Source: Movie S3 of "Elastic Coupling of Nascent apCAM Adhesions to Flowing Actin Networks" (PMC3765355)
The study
The authors place beads coated with apCAM, an immunoglobulin-family adhesion molecule, on growth cones of cultured Aplysia bag cell neurons. They hold the beads with optical tweezers to study the mechanics of early adhesions between the bead and the actin network inside the cell, which undergoes retrograde flow.

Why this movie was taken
It shows the force feedback assay. Label-free DIC time-lapse, single panel, no drug treatment mentioned. The coated bead is 2 µm in diameter; its contour is drawn in green and a red cross marks the optical trap. Printed text gives the trap mode ("Passive trap" in the first and last frames). A passive trap stays still; under force feedback the trap is moved, using real-time images of the bead, to keep a fixed bead-trap separation and so a set force. The force can be changed or the trap turned off. Field of view 42 x 42 µm; 153 frames over 153 s, about 1 s apart; each frame appears to be repeated about five times in the file.

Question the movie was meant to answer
How does the bead move, in direction and speed, in the different trap modes and when the restraining force is changed?

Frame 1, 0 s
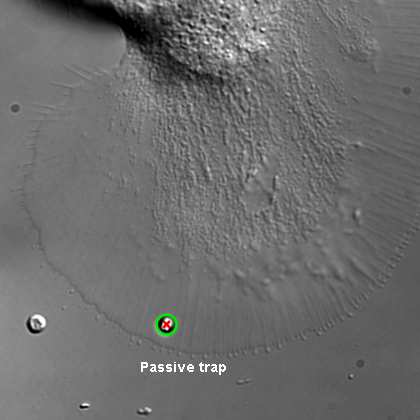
This bag cell neuron growth cone has spread into a broad fan. Its organelle-rich central domain looks coarse and granular, a transition zone of low ruffles borders it, and a thin, nearly organelle-free peripheral domain reaches the leading edge. The fine radial ribs in that outer sheet are most likely filopodial actin bundles, ending at the small tips that stud the margin, with a lamellipodial actin meshwork between them. In such growth cones, actin assembles at the edge, myosin II contracts the network and assembly pushes against the membrane, so the network moves steadily toward the central domain, where it is disassembled. A single frame cannot show this flow.

The apCAM bead stands in for a neighbouring cell: its coat can bind apCAM in the neuron's membrane homophilically, and these receptors may couple, through linker proteins, to the moving actin. The trap opposes that pull, testing how firmly the adhesion grips the flow.

The bead now sits over the peripheral domain, about 2–3 µm behind the leading edge, where it could be exposed to flow. The passive trap's cross lies at the bead's centre, so the neuron is exerting little or no net lateral pull that we can detect; coupling is probably absent or still weak.

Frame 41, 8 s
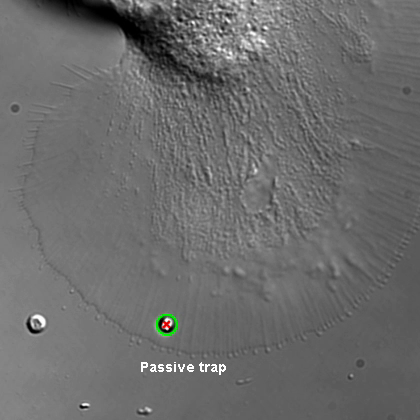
The apCAM bead is not yet being carried by the growth cone's actin. Over 8 s it stays centred on the stationary trap, so there is still no measurable pull. In bag cell growth cones, peripheral flow typically runs at several µm/min, so a firmly coupled, weakly held bead should have shifted by roughly half a micrometre. Either apCAM bonds have not formed, or the bound receptors still slip on the network. A stiff trap could also hide a small force.

The cytoskeleton around it is active. Several ruffles along the transition zone ahead of the bead seem to shift a fraction of a micrometre toward the central domain, which fits retrograde flow, and a tall ruffle farther along the zone flattens after about 3 s. The leading edge hardly moves, so assembly there probably balances the rearward flow. In the central domain, organelles rearrange and an organelle-poor gap becomes clearer, probably through microtubule-based transport, with no evident link to the bead.

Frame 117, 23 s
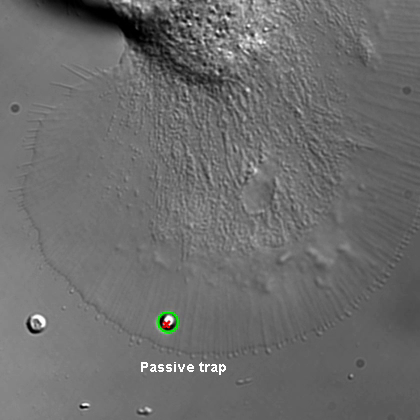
The growth cone has begun to pull on the apCAM bead, so its receptors are probably coupling to the flowing actin. The bead starts to creep away from the stationary trap at about 12–14 s, is nearly 0.2 µm off by 18 s and about 0.3 µm off by 23 s, displaced toward the central domain. The bead lying off the cell does not shift, which argues against stage drift. Because a passive trap acts like a spring, this growing offset means the adhesion carries a small rearward force that rises steadily.

Ruffles and fine texture on both sides of the bead stream centripetally at roughly 3.3 µm/min, while the leading edge holds its place. The bead now moves at about half that speed. Its early stillness probably reflects missing or slipping bonds; the present lag could be continued slip, or strain building in a linkage whose actin end is already moving at full speed. A brief, reversible grip could look the same so far.

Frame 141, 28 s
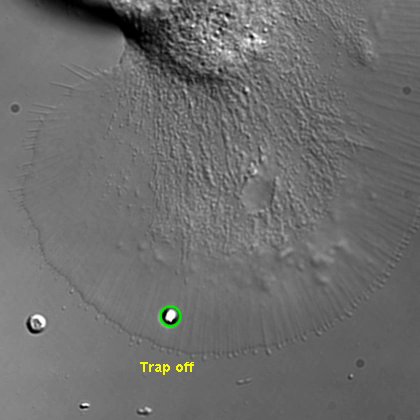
The growth cone's grip on the apCAM bead was already under tension, and turning off the trap has let it relax. Until about 27 s the neuron draws the bead only about 0.12 µm farther, to some 0.43 µm from the trap centre, roughly half the distance the flow covers in that time. Once the trap is off, the bead jumps about 0.5 µm toward the central domain within about a second, while the leading edge stays put.

That is many times faster than the actin moves, so steady transport alone cannot account for it. More likely, apCAM, membrane and actin linkages stretched while the trap held the bead back, then recoiled. After the jump the bead has travelled about 0.9 µm in all, close to what flow at 3.3 µm/min would cover since the pull began at 12–14 s. Most of the lag was therefore probably strain stored in an engaged adhesion rather than slip. A loosely tethered bead could also hop by thermal motion, but the centripetal direction favours recoil; continued inward travel at flow speed would support firm coupling.

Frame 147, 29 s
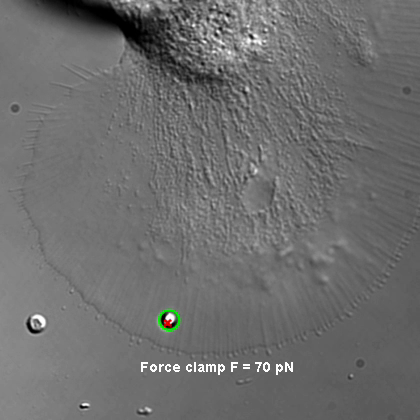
The adhesion between the apCAM bead and the growth cone yields when the load returns. As the trap switches to a 70 pN force clamp, the bead moves about 0.4 µm back toward the leading edge within a second, reversing most of its inward jump. The trap centre now lies about 0.3 µm peripheral to the bead, so it pulls against retrograde flow. That separation is no larger than just before the trap was turned off, so the load may not yet have reached the printed value. The leading edge and the off-cell bead hold still, so the cell itself has not shifted.

This near-reversal fits an elastic linkage of receptors, membrane and actin that recoils when freed and stretches when loaded. If all the movement is elastic, 70 pN over 0.4 µm implies a soft coupling, at most about 0.2 pN/nm. Bead rolling, membrane tethering or slipping bonds could also contribute. The trap was off too briefly to test whether flow would carry the bead. Inward travel against the clamp would show firm coupling, whereas outward drift would mean the bonds are yielding.

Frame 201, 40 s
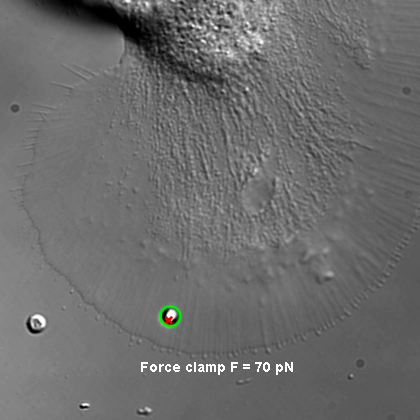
The growth cone now hauls the apCAM bead inward against the force clamp, so the receptors are holding onto the flowing actin rather than letting go. The bead slips outward by another 0.06 µm or so until about 31 s and has regained that by about 33 s. It then travels toward the central domain, covering about 0.35–0.4 µm by 40 s. The trap stands still until about 35 s, then follows in small steps, about 0.45 µm behind on the leading-edge side. The margin and the off-cell bead stay put.

Because the bead–trap separation, and so the force, stays nearly constant, a purely elastic linkage should keep a constant stretch, so this travel should report movement of its actin anchor. The later speed, roughly 3.1 µm/min, nearly matches the 3.3 µm/min of the texture streaming past on either side. The initial pause could reflect viscous creep or bond slippage cancelling the flow, followed by firmer engagement; local actin slowing under load is also possible. The lack of sustained outward drift favours stretch over bond failure at 29 s. Transition-zone ruffles keep remodelling, and one farther along becomes more prominent.

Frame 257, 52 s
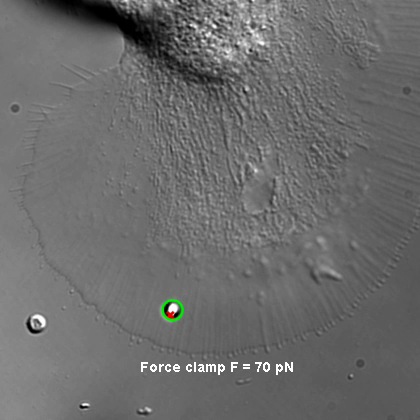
The growth cone keeps pulling the apCAM bead inward while the opposing load is lowered and restored, so the adhesion appears well coupled to retrograde flow. The clamp steps from 70 to 46 to 23 pN between 43 and 48 s, and the bead–trap separation falls to about 0.2 µm. The bead speeds up to about 5 µm/min as the load drops, advancing about 0.45 µm between 42 and 47 s. It stalls for about 2 s as 70 pN returns, then moves inward again.

The net travel of roughly 0.7 µm in 12 s, about 3.4 µm/min, matches the flow and mainly reports the actin anchor. The bead gains about 0.15 µm over that pace on unloading and loses nearly as much on reloading, as a spring would. A 47 pN step over that distance implies roughly 0.3–0.4 pN/nm, stiffer than at first loading. The linkage has perhaps stiffened as more receptors bind actin, though each shift is small. The separation now reaches 0.5–0.6 µm, more than during the first clamp, so the earlier 70 pN may have been only about 55 pN, which would make the first linkage softer still. The leading edge holds still, while the transition-zone ruffle grows into a ridge well away from the bead.

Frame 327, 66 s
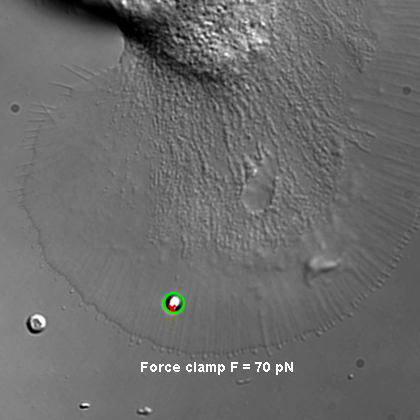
The growth cone hauls the apCAM bead inward under an unbroken 70 pN load, the cleanest evidence so far that the adhesion is carried by actin flow. Over 14 s the bead advances about 0.75 µm, roughly 3.2 µm/min, and the trap follows on its leading-edge side. The pace is fairly even, without the long pause that followed the first 70 pN load. At constant force an elastic linkage adds no net travel, and slipping bonds would slow or reverse the bead, so enough apCAM–actin links probably share the load, with any that break being replaced.

The prominent transition-zone ruffle consolidates and shifts inward by roughly 0.8 µm, similar to the bead, although its changing shape makes it an imperfect flow marker. Smaller ruffles ahead of the bead flatten. The leading edge stays put while the bead retreats from it, consistent with assembly there replacing the actin moving rearward. Fine texture on both sides of the bead streams inward at about 3–4 µm/min, no slower than before the load was applied, so 70 pN on one bead does not visibly brake the surrounding network; slowing directly beneath it cannot be excluded.

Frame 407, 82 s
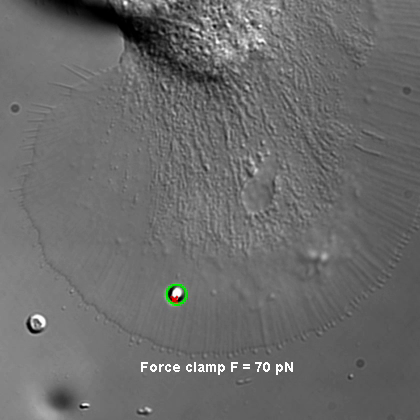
The growth cone keeps drawing the apCAM bead inward at an almost unchanged pace, so the adhesion now behaves like a stable cargo of the actin flow. Under an unbroken 70 pN the bead travels about 0.9 µm in 16 s, roughly 3.5 µm/min, with no visible slip or pause and the trap following on the leading-edge side. It moves roughly parallel to the radial ribs around it, as expected if it is anchored to the peripheral actin network. Sustained speed argues against progressive bond failure, but also shows no clear acceleration, so any further strengthening since about 52 s is not visible as faster travel.

The transition-zone ridge breaks into two compact mounds between 71 and 74 s, then sits nearer the central domain, probably because its protruding actin sheet folds or disassembles as contraction and flow continue. The leading edge and the front of the organelle-rich domain hardly move, so the bead is crossing the peripheral domain rather than being carried by whole-cell retraction.

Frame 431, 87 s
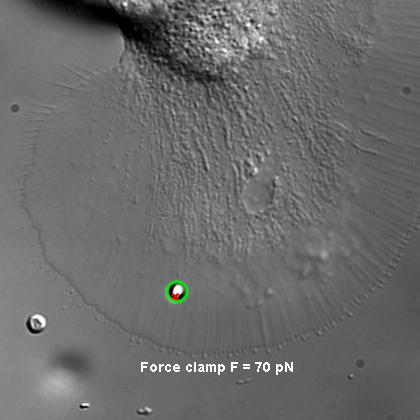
The growth cone continues to carry the apCAM bead inward against 70 pN, with no sign that the adhesion is tiring. The bead advances about 0.3 µm in 5 s, roughly 3.5 µm/min. Over so short a step, that cannot be told apart from its earlier pace, and the trap keeps its place on the leading-edge side. A small bump just central to the bead does not travel with the flow: since the start it has hovered back and forth in the same place, by up to several tenths of a micrometre, and the bead is now closing on it. It is more likely a small organelle jittering along a microtubule than a mark on the actin network, so it cannot be used to judge slip.

In the transition zone, the two mounds left by the ridge lose their paired form and become a single peak with a more diffuse surround, so the protruding membrane and actin are probably still being folded or disassembled. Low ruffles between there and the bead also change shape. The leading edge holds still, so assembly there probably still balances the rearward flow.

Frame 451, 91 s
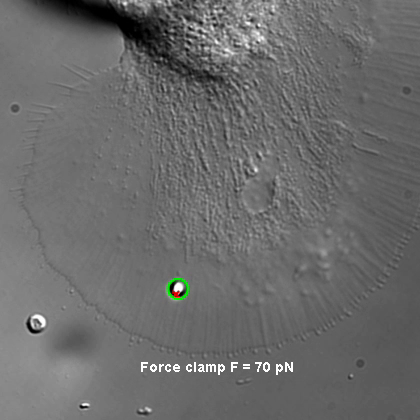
The growth cone carries the apCAM bead still farther inward under the same 70 pN, so the adhesion keeps transmitting actin flow. The bead gains about 0.25–0.3 µm in 4 s, within error of its earlier 3.5 µm/min, and the trap keeps its offset on the leading-edge side. The margin and the off-cell bead stay put, so the movement belongs to the bead and its actin anchor. The small bump ahead of the bead stays nearly where it was, and the bead has almost reached it, again unlike a feature riding on the flow.

The transition-zone peak loses relief and becomes a looser group of small bumps, while ruffles between it and the bead turn more rounded. This probably reflects continuing local actin assembly, folding and disassembly, with no evident link to the bead.

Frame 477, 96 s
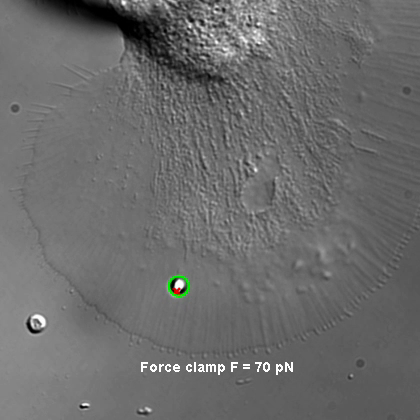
The growth cone keeps hauling the apCAM bead inward at its established pace, so the adhesion still transmits actin flow under an unbroken 70 pN. The bead gains about 0.3 µm in 5 s, and since 52 s it has covered roughly 2.5 µm at a mean of about 3.5 µm/min, with the trap following on its leading-edge side. No obvious slip or recoil interrupts this, so any bonds that break are probably replaced quickly enough to keep the grip.

The cell's inner architecture shows no clear response to the bead. In other Aplysia work, apCAM-binding beads couple to actin flow, and immobilising them restructures the actin and then lets microtubules extend toward the adhesion [PMC4754453]. Here the organelle-rich front stays about where it was, a few micrometres ahead, and the bead closes the gap. A force that lets the bead move, for this short a time, may not trigger that response.

Transition-zone ruffles away from the bead break into discrete rounded bumps, continuing their local remodelling, while the leading edge holds its place.

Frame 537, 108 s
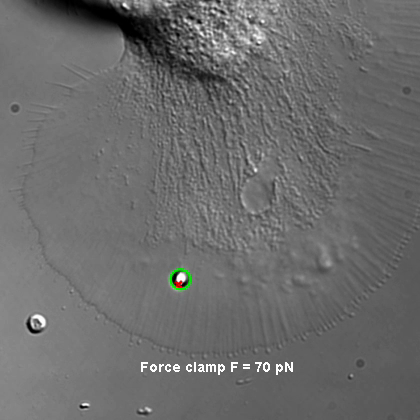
The growth cone draws the apCAM bead inward at essentially the same pace, and neighbouring structures now give a better hint that bead and actin move together. Under an unbroken 70 pN the bead gains about 0.7 µm in 12 s, roughly 3.4 µm/min, without visible slip, and the trap keeps its offset on the leading-edge side. A faint bump in the same zone, about 4 µm to one side, moves centrally by a similar 0.8 µm. If it rides on the network, the loaded adhesion slips little and hardly slows the actin locally, though a single soft-edged marker cannot prove this.

The organelle-rich front ahead of the bead appears to draw back slightly, by about half a micrometre, so the gap hardly closes this time. Flow may be sweeping organelles or microtubules rearward; there is still no sign of recruitment toward the adhesion.

Scattered transition-zone bumps gather into a stronger peak, so ruffling continues there while the leading edge holds.

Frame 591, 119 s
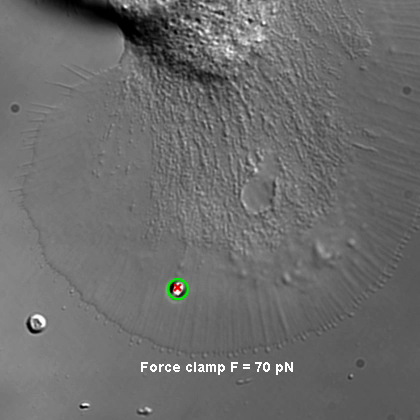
The growth cone's grip on the apCAM bead fails abruptly: its link to flowing actin has probably ruptured or slipped. Until about 115 s the neuron hauls the bead inward another 0.4 µm at its usual pace. At about 116 s the bead stops and slips back by roughly 0.1 µm, then holds for a second. Between 117 and 119 s it jumps about 1.4 µm toward the leading edge, while the margin and off-cell bead stay put.

With the force setting unchanged at 70 pN, this is not stretch from added load, and it far exceeds the 0.4 µm displacement at first loading. The bead now lies almost at the trap centre, so little lateral force remains despite the label; the trap itself has also moved outward, probably as feedback chased the freed bead. Homophilic bonds or receptor–actin linkers could have failed, perhaps leaving a membrane tether. "Stable cargo" overstated the adhesion's durability: transport gave no gradual slowing as a warning, only the small slip a second or two before, which may mean that some bonds gave way first and shifted their load onto the rest. Transition-zone ruffles keep remodelling.

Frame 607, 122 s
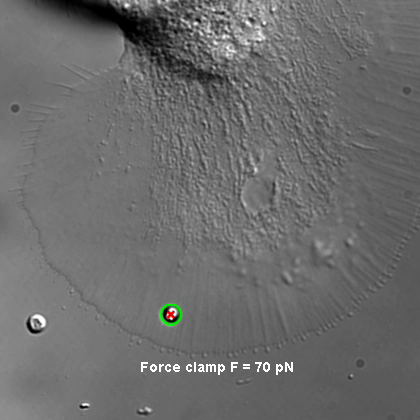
The bead has lost its load-bearing connection to the growth cone's actin and is being towed outward, which supports detachment over a partial slip or more stretch. It travels about 2.6 µm toward the leading edge, roughly 1.2 µm in each of the first two seconds but only 0.3 µm in the third. That initial speed is about 20 times that of the earlier inward transport, and the reversal since 117 s has undone most of that progress.

The trap centre stays within about 0.2 µm of the bead, against almost 0.6 µm during transport, so the force is probably well below the printed 70 pN. An unattached bead meets little drag and keeps catching the trap, while feedback probably keeps moving the trap away to restore the separation. The late slowing could mean that the trap slowed, a membrane tether tightened or apCAM bonds re-formed; the small offset suggests little tension.

The margin holds and the transition-zone bumps shift only slightly, so release causes no obvious wider response. Renewed inward travel would indicate re-engagement.

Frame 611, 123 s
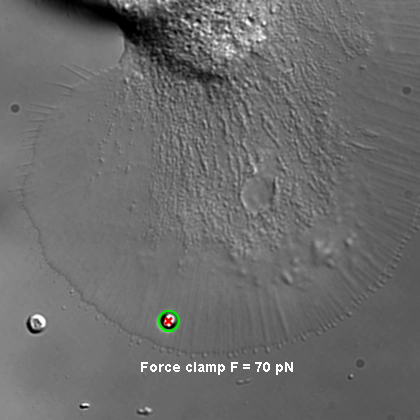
The bead is still free of the growth cone's actin flow and resumes its outward slide. It moves about 0.7 µm toward the leading edge in one second, more than twice the preceding step, roughly along the radial ribs. This makes re-formed apCAM bonds or a tightening membrane tether less likely explanations for the brief slowing at 122 s. Uneven trap movement is simpler, although a weak, short-lived contact that broke again remains possible.

The trap centre still coincides with the bead within measurement error, so the tow probably needs little force despite the 70 pN label, and any remaining tether must be slack or very compliant. The bead is now about 3 µm from the margin, near where it began, with essentially all its inward transport undone. The leading edge, radial ribs and transition-zone bumps show no clear change, so losing this load causes no visible reorganisation of the cell's actin on this timescale.

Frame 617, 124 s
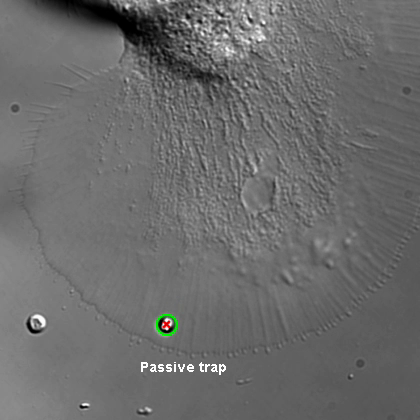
The bead remains uncoupled from the growth cone's actin, and the return to a passive trap gives a cleaner test of that. It moves another 0.4–0.5 µm toward the leading edge as the trap comes to rest exactly where it stood at the start, and sits within measurement error of the trap centre. With no feedback now chasing the bead, this centring means that neither retrograde flow nor a membrane tether is exerting a lateral pull we can detect, although one second is short and a stiff trap could hide a weak force.

The bead again lies over the peripheral domain, roughly 2.5 µm from the margin, as at the start. The first adhesion took about 12–14 s to produce a visible offset, so continued centring for a few seconds would not exclude new apCAM bonds. A growing displacement toward the central domain would indicate re-coupling. The margin, radial ribs and transition-zone bumps show no clear change.

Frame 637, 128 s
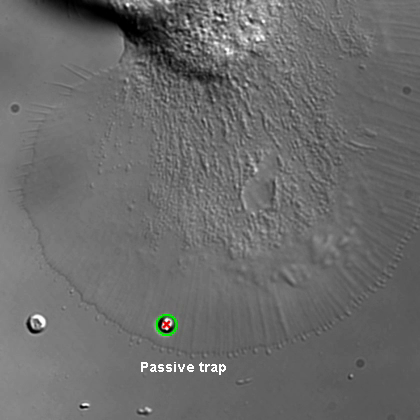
The apCAM bead still shows no sign of recoupling to the growth cone's actin. Over these 4 s in the passive trap it stays centred to within a few hundredths of a micrometre, whereas a bead firmly tied to flow at the earlier 3.5 µm/min could have moved almost 0.25 µm inward if nothing held it. Any new apCAM bonds are therefore probably absent, slipping on the network or too compliant to pull visibly. This repeats the lag before the first adhesion, which lasted about 12–14 s, so 4 s cannot say whether the bead or its receptors have lost the ability to bind.

The neuron's own traffic continues. In the central domain, the rounded organelle-poor gap opens rearward into a tapered shape, mostly after 126 s, probably as organelles are carried aside along microtubules or the cytoplasm deforms locally. Transition-zone bumps soften and one elongates, continuing their local remodelling. The leading edge and radial ribs hold, and the darkening over the lateral flank is an out-of-focus shadow, not a cell response.

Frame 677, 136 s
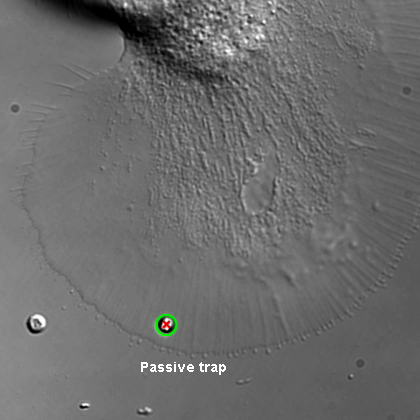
The growth cone still exerts no detectable pull on the apCAM bead, so the adhesion that failed has not visibly re-formed. The bead stays within a few hundredths of a micrometre of the stationary trap centre, now 12 s after feedback ended, whereas firm coupling to flow at the earlier 3.5 µm/min could have moved a freely carried bead about 0.7 µm. Missing bonds or receptors slipping on the network remain likely. The first adhesion needed about 12–14 s before it pulled visibly, so slow re-engagement is still possible.

The cell itself remains active, which makes a general halt of flow an unlikely explanation. A small bump left where the bead let go keeps moving toward the central domain at between 2 and 3 µm/min. On the lateral flank, several organelles strung in a row, probably along a microtubule, drift perhaps 0.3–0.5 µm the same way, though motor transport could contribute. Transition-zone bumps lose relief and one narrows into a thin fold, while the organelle-poor gap rounds at its front and its rear narrows as surrounding organelles shift. The leading edge holds.

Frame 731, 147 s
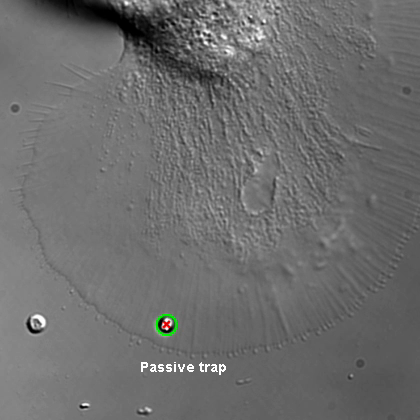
The growth cone still exerts no detectable pull on the apCAM bead, and this lag is now well beyond the 12–14 s before the first visible offset. The bead stays within a few hundredths of a micrometre of the passive trap centre 23 s after feedback ended, so slow re-engagement on the earlier schedule becomes a weak explanation.

Continuing flow makes the lack of pull more informative. A rounded bump in the lateral peripheral domain shifts about 0.5 µm centripetally in 11 s, and fine texture on both sides of the bead streams inward at roughly 3.5 µm/min, as fast as when the bead was being carried. The actin beneath the bead is therefore probably still moving, while bonds are missing or slipping. Rupture may have left receptors or membrane on the bead, masking its coat, or it may sit slightly above the membrane; chance variation in binding remains possible after one trial.

The thin transition-zone fold collapses to a small bump while neighbouring bumps join into a ridge, continuing local actin remodelling. Lateral organelles stay strung in rows, some shifting inward, probably along microtubules. The leading edge holds.

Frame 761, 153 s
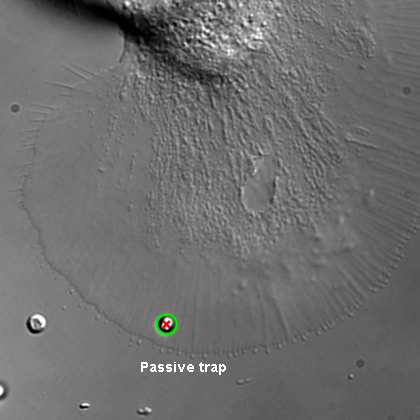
The growth cone still exerts no detectable pull on the apCAM bead, so the movie ends without visible recoupling. The bead stays within a few hundredths of a micrometre of the passive trap centre 29 s after feedback ended, about twice the lag before the first pull, when firm coupling at the earlier 3.5 µm/min could have carried it about 1.7 µm inward if nothing held it. This adds to the case for missing or slipping bonds, but one trial cannot separate a masked coat or poor contact from chance.

The actin-rich transition zone stays active: the ridge breaks into separate bumps by about 151 s, and a low transverse fold appears on its peripheral side, probably a new ruffle. The rounded lateral bump elongates and shifts partly along the margin, so it is a poor flow marker by itself, but texture nearer the bead goes on streaming inward. The leading edge and radial ribs hold.

Across the movie, then, the neuron carried the loaded bead inward steadily at the speed of the surrounding actin flow, while abrupt outward motion followed adhesion failure.

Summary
This bag cell neuron growth cone holds its leading edge in place while actin, in such cells, assembles there and flows toward the central domain; here texture beside the bead streams inward at about 3–4 µm/min throughout. The apCAM bead probes whether receptors in the membrane can grip that flow. For about 12–14 s it stays centred in the passive trap, so coupling is missing or slipping. The neuron then pulls it slowly inward, 0.4 µm by 27 s. At 28 s, with the trap off, the bead jumps inward about 0.5 µm, and at 29 s a 70 pN load draws most of that back, as a stretched, elastic linkage would behave. From roughly 33 to 115 s the cell hauls the loaded bead inward more than 4 µm, through a brief lowering of force. After a 0.1 µm slip at 116 s, the adhesion apparently fails between 117 and 119 s, and the trap tows the bead outward until 124 s. No visible recoupling follows by 153 s, although flow and transition-zone remodelling go on.

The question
The movie answers it partly. In the passive trap the bead is still at 0–12 s and 124–153 s, and between 13 and 27 s creeps inward at about 1.7 µm/min, half the flow speed, against a rising trap force. With the trap off (28 s) it jumps inward, and on loading (29 s) it moves back outward. Under 70 pN it travels inward at about 3.5 µm/min (40 and 91 s frames), the same speed as the actin beside it. While the force drops to 46 and 23 pN it speeds up to about 5 µm/min (43–47 s), then stalls for about 2 s as 70 pN returns. These shifts look elastic, the mean stays near 3.4 µm/min, and the steps are too short for a force–speed relation. From 117 s it moves outward, initially over 1 µm/s, with the trap centred on it (123 s), so the printed 70 pN no longer describes its load. It ends where it began because the trap returns to its starting position.

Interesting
First, the early linkage seems soft (at most about 0.2 pN/nm), whereas the unloading and reloading steps at 43–50 s each shift the bead by only about 0.15 µm for 47 pN, or 0.3–0.4 pN/nm. More receptor–actin links may stiffen the adhesion with time. The trap–bead separation during the first 70 pN was smaller than later (0.46 against 0.58 µm), so the first load is uncertain. I am moderately confident of the elasticity, less so of stiffening. Repeated force steps at faster sampling, with and without actin disruption, would test both.

Second, the adhesion fails abruptly after long steady transport, then does not visibly re-form within 29 s, twice the first lag. Receptors or membrane left on the bead might mask its coat, or contact may be poor. In the study's trap-and-release movie, however, one bead brought back to its start is carried inward again about 18 times, after holds of 5 to 20 s or so, so reuse does not in general spoil a bead. Release is fairly certain, the cause is not. Labelled apCAM and a membrane dye on the bead, plus pressing it down again over many trials, would help.

Third, an organelle-poor pocket in the central domain becomes sharply bounded by 40 s and tapers rearward from 128 s. It could be a vacuole or a region organelles are excluded from. The shape change is clear, its nature a guess. Membrane, fluid-phase, actin and microtubule labels could distinguish these.

